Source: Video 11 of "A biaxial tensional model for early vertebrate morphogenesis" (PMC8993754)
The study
The authors ask which mechanical forces shape the early vertebrate body and head. They combine time-lapse microscopy of developing chicken embryos with two-dimensional numerical simulations of tissue treated as a viscous material.

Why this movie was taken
It records living tissue in the presumptive mouth region, at what the authors call the earliest stage of mouth formation, for comparison with their simulations. It shows the anterior part of a chicken blastodisc (the disc-shaped early embryo) by time-lapse video-microscopy at 10X magnification. It is a single greyscale panel; no fluorescent marker, stain, genotype or treatment is mentioned. The matching figure places anterior to the left and posterior to the right, and says an anterior sector is already present at the start, partly visible by its darker contrast; the file is assumed to have the same orientation. There are 50 frames. No clock or scale bar is visible in the frames seen, and the frame interval, total duration and exact age of the embryo are not stated.

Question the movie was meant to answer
How, if at all, do the tissue and the outline of the anterior sector move and change shape over time in the presumptive mouth region?

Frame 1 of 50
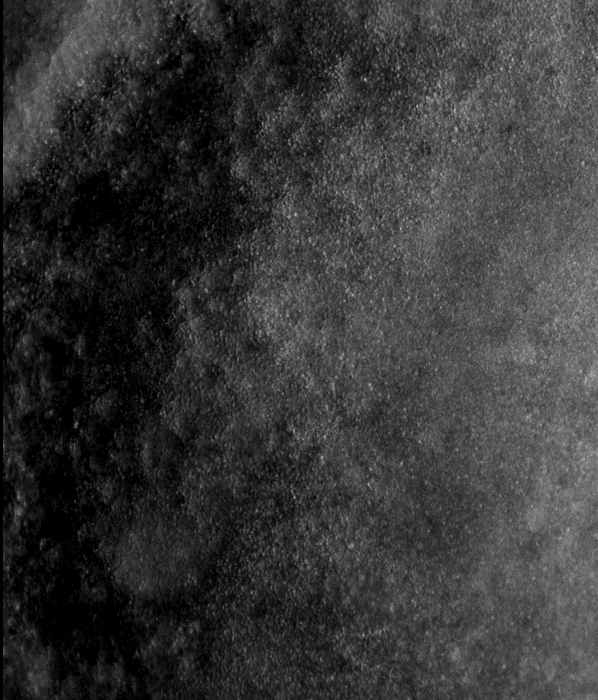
The chicken blastodisc is a thin living sheet on the yolk: an upper epithelium, the epiblast, above a looser lower layer of hypoblast and yolk-rich endodermal cells. From other work, gastrulation movements carry cells through this disc over millimetres, and mesoderm later spreads between the layers. The mouth arises at the front of the head, where ectoderm and endoderm stay in direct contact with no mesoderm between them. The epithelium transmits tension, so pulling or flow in one part can bend or stretch a boundary elsewhere. The movie asks whether the anterior sector's outline deforms this way.

At the start the tissue is already regionalised. Posteriorly, a fine, even grain of cell-sized bright points suggests a continuous, closely packed sheet. Anteriorly, a darker, arc-like territory has coarse, rounded lumps, probably clusters of yolky deep cells or uneven thickness beneath the epiblast. Its posterior border is ragged and graded rather than a sharp fold, and a paler oblique band bounds it on one anterior flank, perhaps the transition toward the area opaca. Because the contrast is unlabelled, darkness reports thickness, yolk content or surface tilt, not cell fate. I see no mouth opening, head fold or foregut pocket, and one frame cannot reveal motion.

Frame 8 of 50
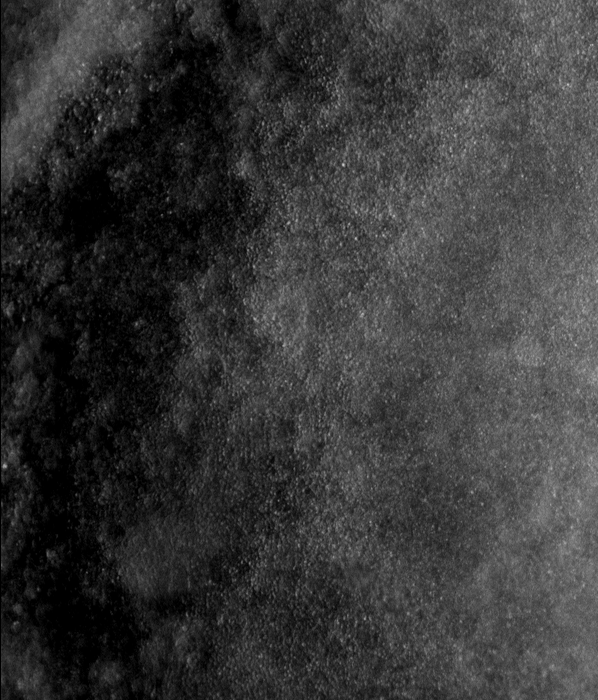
The sheet is already converging on its midline, although the sector's outline hardly changes. Behind the sector, the cell-sized grain on both flanks streams toward the axis, so patches facing each other across it come about 5% closer over this interval. Along the axis the tissue separates instead, by 2–3%, moving slightly forward in the sector and backward behind it. These opposed movements cannot be drift of the whole specimen. Narrowing across the axis with lengthening along it is convergence and extension; cell intercalation or a pull from the lengthening trunk could each produce it. In other early chick embryos, a strong backward pull of the median axis precedes neural roll-up (PMC9674774).

The sector's posterior border keeps its indentations, and the rounded pale patch inside it keeps its crisp edge. Next to the pale anterior band, rounded bodies become slightly more distinct and form a small cobbled patch. Yolky deep cells could be rearranging there, or the sheet may shift slightly through focus. No folding or mouth opening is visible.

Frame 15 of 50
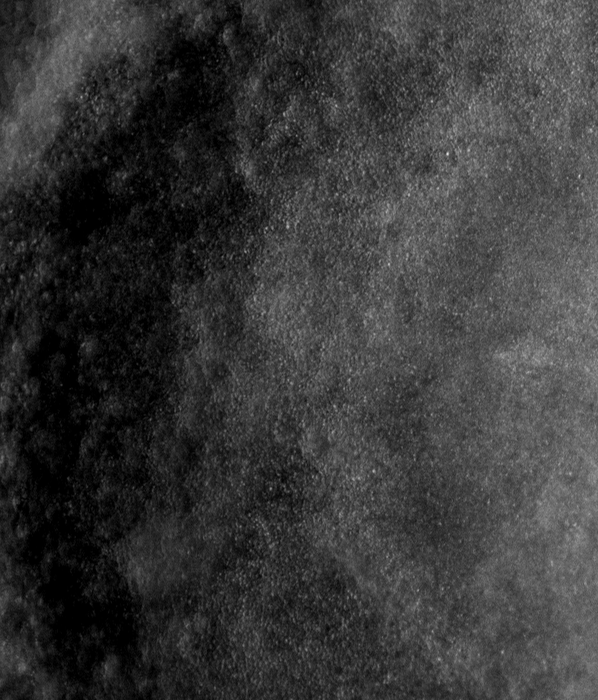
The flanks keep sliding toward the axis behind an outline that stays nearly in place: facing patches behind the sector draw about 6% closer in this interval, and tissue along the midline lengthens by about 4%. Viscous flow is therefore under way in the sheet even though its main boundary looks still. Along the oblique flank parts of that boundary, the tissue shortens across the border and stretches along it, so strain is beginning to gather there.

Farther posteriorly, a small rounded pale patch lengthens along the head-tail direction into a more granular streak, as expected where tissue converges from both sides and extends backward. On the flank with the rounded pale lobe, an oblique boundary between darker and paler tissue grows clearer; the sheet may be thickening or bending there, or deep cells may end beneath it.

The dark hollow beside the lobe fades and the lobe's edge softens while the lobe persists, which suggests local flattening. The cobbles near the pale anterior band blur while the posterior grain stays sharp, so a local change in depth is likelier than a focus shift of the whole field.

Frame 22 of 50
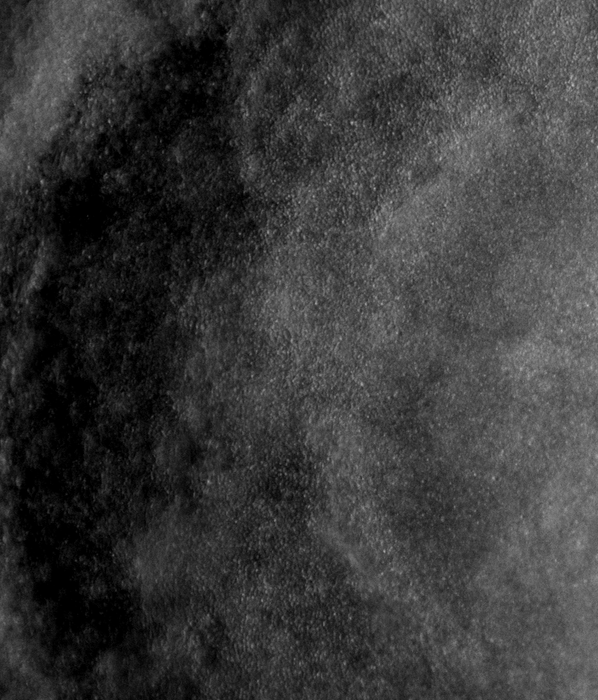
The converging sheet behind the anterior sector is organising into a bilateral pattern. The oblique boundary on one flank now has a clear counterpart on the other, as a pale, granular band against smoother, darker tissue behind it. The two limbs converge anteriorly, forming a blunt chevron around the axis marked by the pale streak. Their mirror symmetry fits the mirror-image flow, which draws facing patches another 7% together, and argues against a simple local tilt. In a companion study of chick embryos, the disc-shaped inner territory is the neural plate and the next ring is dorsal ectoderm (PMC9674774), so the limbs could be the plate's edge; ridges or the front of deep tissue would look similar.

The sector's ragged border barely moves, but tissue behind its flank parts slides along and gathers against it, shortening across the border faster than before. Its middle part still lengthens slightly from head to tail. A short oblique ridge appears near the anterior margin late in the interval, probably a small crease. No mouth opening or head fold is visible.

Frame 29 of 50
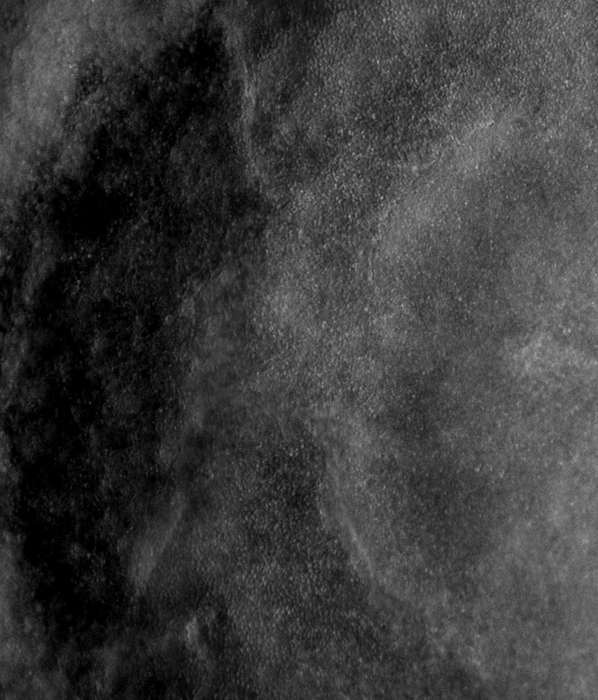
The sheet is concentrating its broad relief into narrow creases along boundaries already present. On the flank with the rounded lobe, a short bright segment in the chevron's limb lengthens into a smooth curved line and the lobe narrows to an oblique streak; on the opposite flank, the sector's ragged border sharpens into a thin line. Both sector-border lines form where tissue shortens across the border, by about 1% per frame, while stretching along it. Compression across a soft or stepped boundary, buckling it, is therefore a likely cause, although active contraction of border cells would give the same strain and deep tissue may also guide it.

The sector-border lines slant backward toward the midline, while the chevron's limbs converge forward, leaving a waist between them. The flanks flow into this waist, and facing patches draw another 7% closer, about 23% since the start. Head-to-tail lengthening of the midline meanwhile slows almost to a stop, so the extension that accompanied convergence is ending here. The anterior ridge fades, the sector's border itself has barely shifted, and no mouth opening is visible.

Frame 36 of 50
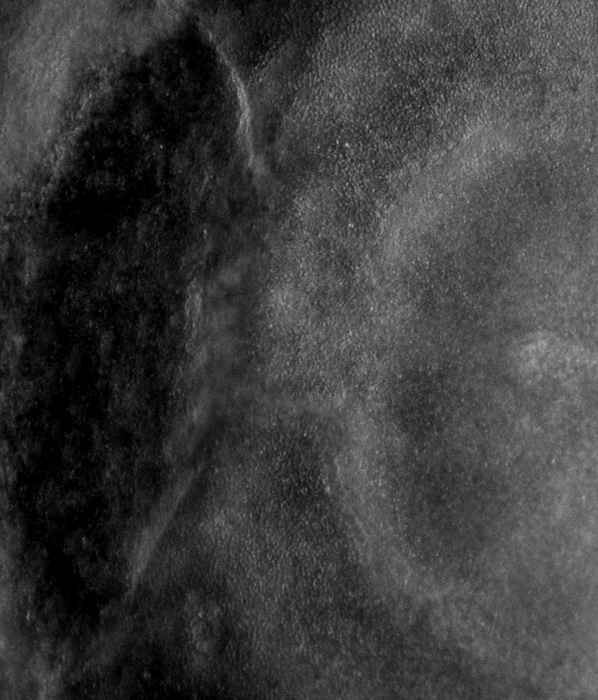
The anterior sector is constricting, and its ragged posterior border is becoming a smoother, narrow crease that lengthens from both flanks. The flank creases ride with the tissue as it moves toward the axis, and their outer ends swing slightly forward; on one flank the thin line brightens and curves, and on the other the lobe's streak extends toward the midline. Between them a short pale edge sharpens, with grain elongated along it and a darker strip behind. Tissue along this middle part is shortening, not stretching, so its aligned grain more likely reflects fine wrinkling or cells squeezed from front and back.

The head-to-tail flow also begins to reverse: sector tissue at the midline now moves backward faster than the tissue behind it, so the two sides of the border start to close. The chevron's limbs, carried inward with the flow, round into a broad arch, and the crease in one limb softens. A faint head-to-tail ridge now links border and arch near the axis, where side-to-side shortening is steepest, so it is probably a compression wrinkle. No mouth opening is visible.

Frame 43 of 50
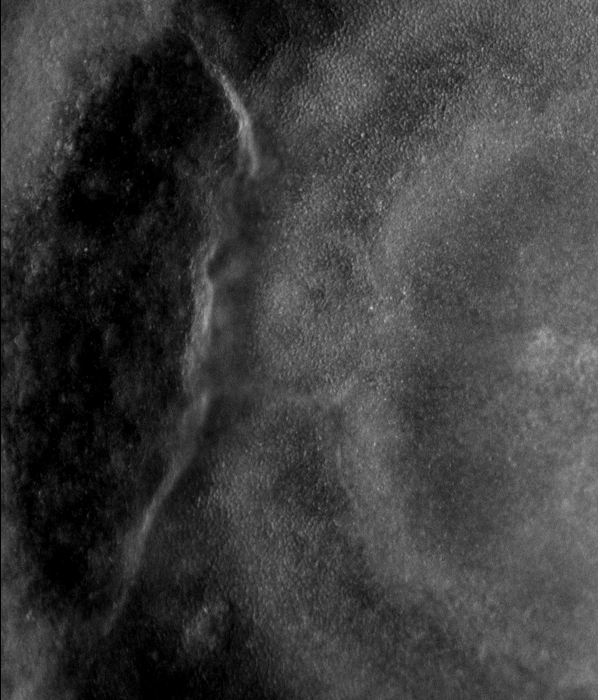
The sector's posterior border is turning from separate creases into one nearly continuous fold-like line. The middle segment brightens and lengthens both ways, nearly meeting the crease on the flank of the former rounded lobe, which also extends farther laterally. On the opposite flank the crease brightens, but a gap remains, crossed only by faint curved strands. Both flank creases are still carried toward the axis and forward, while the middle edges backward, so the outline is beginning to reshape as the sector narrows.

Midline tissue on the two sides of the border closes by about 4%, and the border's middle shortens along its length too. A sharp kink forms in the middle segment around a dark notch, which deepens and stays. A sheet compressed in both directions would buckle this way; attachment to deeper tissue may help. In chick embryos generally, the head fold begins as a crescent-shaped crease in front of the neural plate; this line could be related, but its depth is unseen.

The ridge linking border and arch persists and is carried slowly with the converging tissue. No mouth opening is visible.

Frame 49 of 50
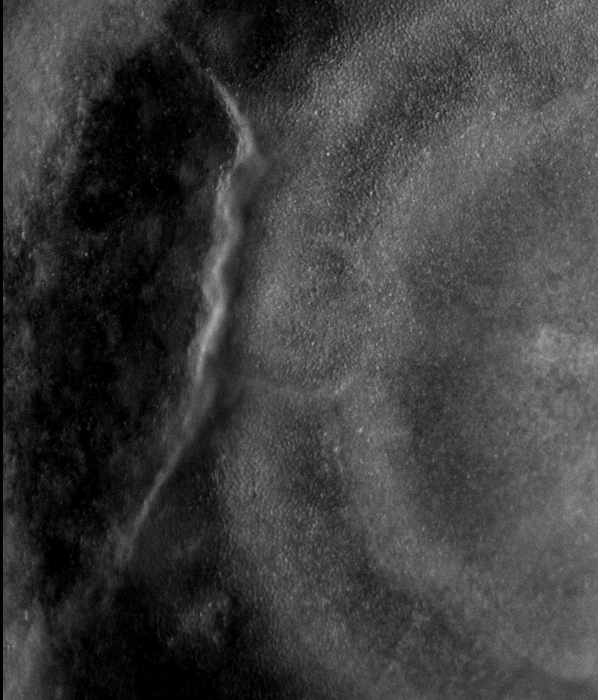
The sector's posterior border has joined into one continuous, wavy crease, so the tissue now bends along a shared line instead of in separate segments. The middle segment grows across the last gap as the faint curved strands gather into a bright band, which meets the opposite-flank crease at a sharp corner.

Tissue now closes on this line from both sides: sector tissue moves backward while tissue behind the border moves forward, against its earlier direction. The midline distance across the border shrinks by roughly a tenth in this interval, as the middle crease shifts slightly backward and the dark strip narrows. A fold taking up tissue from both sides would do this. Side-to-side convergence continues but slows, so shortening is turning toward the head-tail direction.

The notch opens into a gentle undulation although tissue along the border is still shortening. Passive stretching therefore did not pull it flat; a contracting border or the closing fold could have. The crease's far end on the former-lobe flank fades, perhaps by relaxing or leaving focus. The line could be an early head fold or presumptive mouth boundary, but neither its depth nor a mouth opening is visible.

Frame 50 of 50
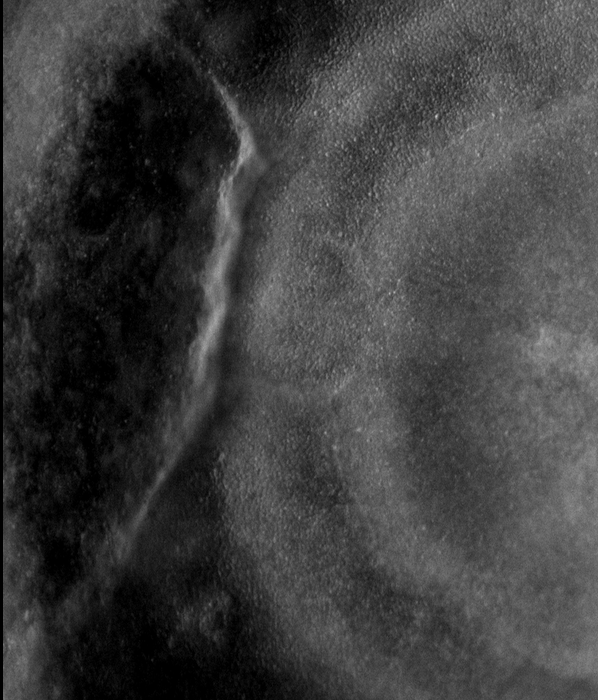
The crease along the sector's posterior border holds its place in this single frame step, so the tissue has kept the bend it built up earlier. The corner where the middle segment meets the flank crease persists, as does the dark strip behind it. The middle segment's waves become shallower and its bright core broader; small buckles may be merging into one fold, but one frame cannot separate that from a slight change of focus. The ridge linking border and arch keeps its contrast, so it is more than a passing flicker.

The movie's answer is therefore that the anterior sector constricts from side to side while its border folds. Facing patches just behind the border end about 36% closer across the axis, and points on its two flanks about a quarter closer. The ragged edge becomes one crease whose flanks have swung forward and inward and whose middle has moved slightly back. Convergence toward the axis, then closing across the border, are measured movements; whether border contraction, pushing from behind or a pull from the axis drives them is not. No mouth opening appears, and whether the crease becomes head fold or mouth margin remains unresolved.

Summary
The early chick embryo is a thin epithelial sheet over looser deep cells, so forces in one region can bend a boundary elsewhere. From the first frames, tissue on both flanks behind the dark anterior sector flowed toward the axis and the midline lengthened, while the sector's ragged border hardly moved. By frames 22–29, this converging tissue formed a bilateral chevron, and creases appeared on the border's flanks, where tissue was shortening across it. By frame 36 the chevron was rounding into an arch, midline lengthening had given way to closing across the border, and a thin ridge linked border to arch. By frame 43, crease segments on the flanks and in the middle nearly joined, with a kinked notch between them. By frames 49–50 they formed one wavy crease, the notch had opened, and tissue approached the line from both sides. Compression with buckling, perhaps helped by contraction of the border, fits these movements, but forces and depth were not measured. Real times are unknown, so only frame numbers can be given.

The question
The movie answers this well for movement and outline. The tissue converges on the axis throughout: facing patches just behind the border end about 36% closer, against about 11% well inside the sector. Midline tissue across the border first spreads by about a tenth until frames 29–36, then closes again. The outline changes from a ragged, graded border (frames 1 and 15) to separate flank creases (frame 29), a nearly continuous line (frame 43) and one angled crease (frame 50). The flank creases travel with the tissue, inward and forward, bringing points on the two flanks about a quarter closer; the middle shifts slightly backward, mainly late. The sector therefore constricts from side to side. Movement of the grain was followed, but not individual cells, so intercalation, division and shape change cannot be separated. Nor does the movie show what drives the flow, or whether the crease becomes head fold or mouth margin. No mouth opening appears.

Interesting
First, flow precedes folding: convergence runs from the start, yet creases appear only from about frame 25, at the oblique flank borders first and in the middle once head-to-tail movement reverses. The order is clear, the cause uncertain. A stiffness step or border contraction could guide folding; laser cuts across and along the border, plus optical sections before creasing, would test it.

Second, the arches separate a coarsely grained outer band from a smoother inner territory (frames 43–50), and the inner arch is carried inward with the tissue. In a companion study of chick embryos, the inner disc is the neural plate, surrounded by dorsal ectoderm (PMC9674774). The pattern is fairly sure, its identity here a probable match; staining for SOX2 and a mesoderm marker such as TBX6 or, for head mesoderm, PITX2, with sections, would help.

Third, a thin head-to-tail ridge links border and arch from about frame 34 to the end, in line with the bright midline patch behind and where side-to-side shortening is steepest. It is probably a compression wrinkle, or a view of midline tissue beneath. The location is well supported, the nature uncertain; time-lapse optical coherence tomography and local cuts beside the ridge would distinguish these.

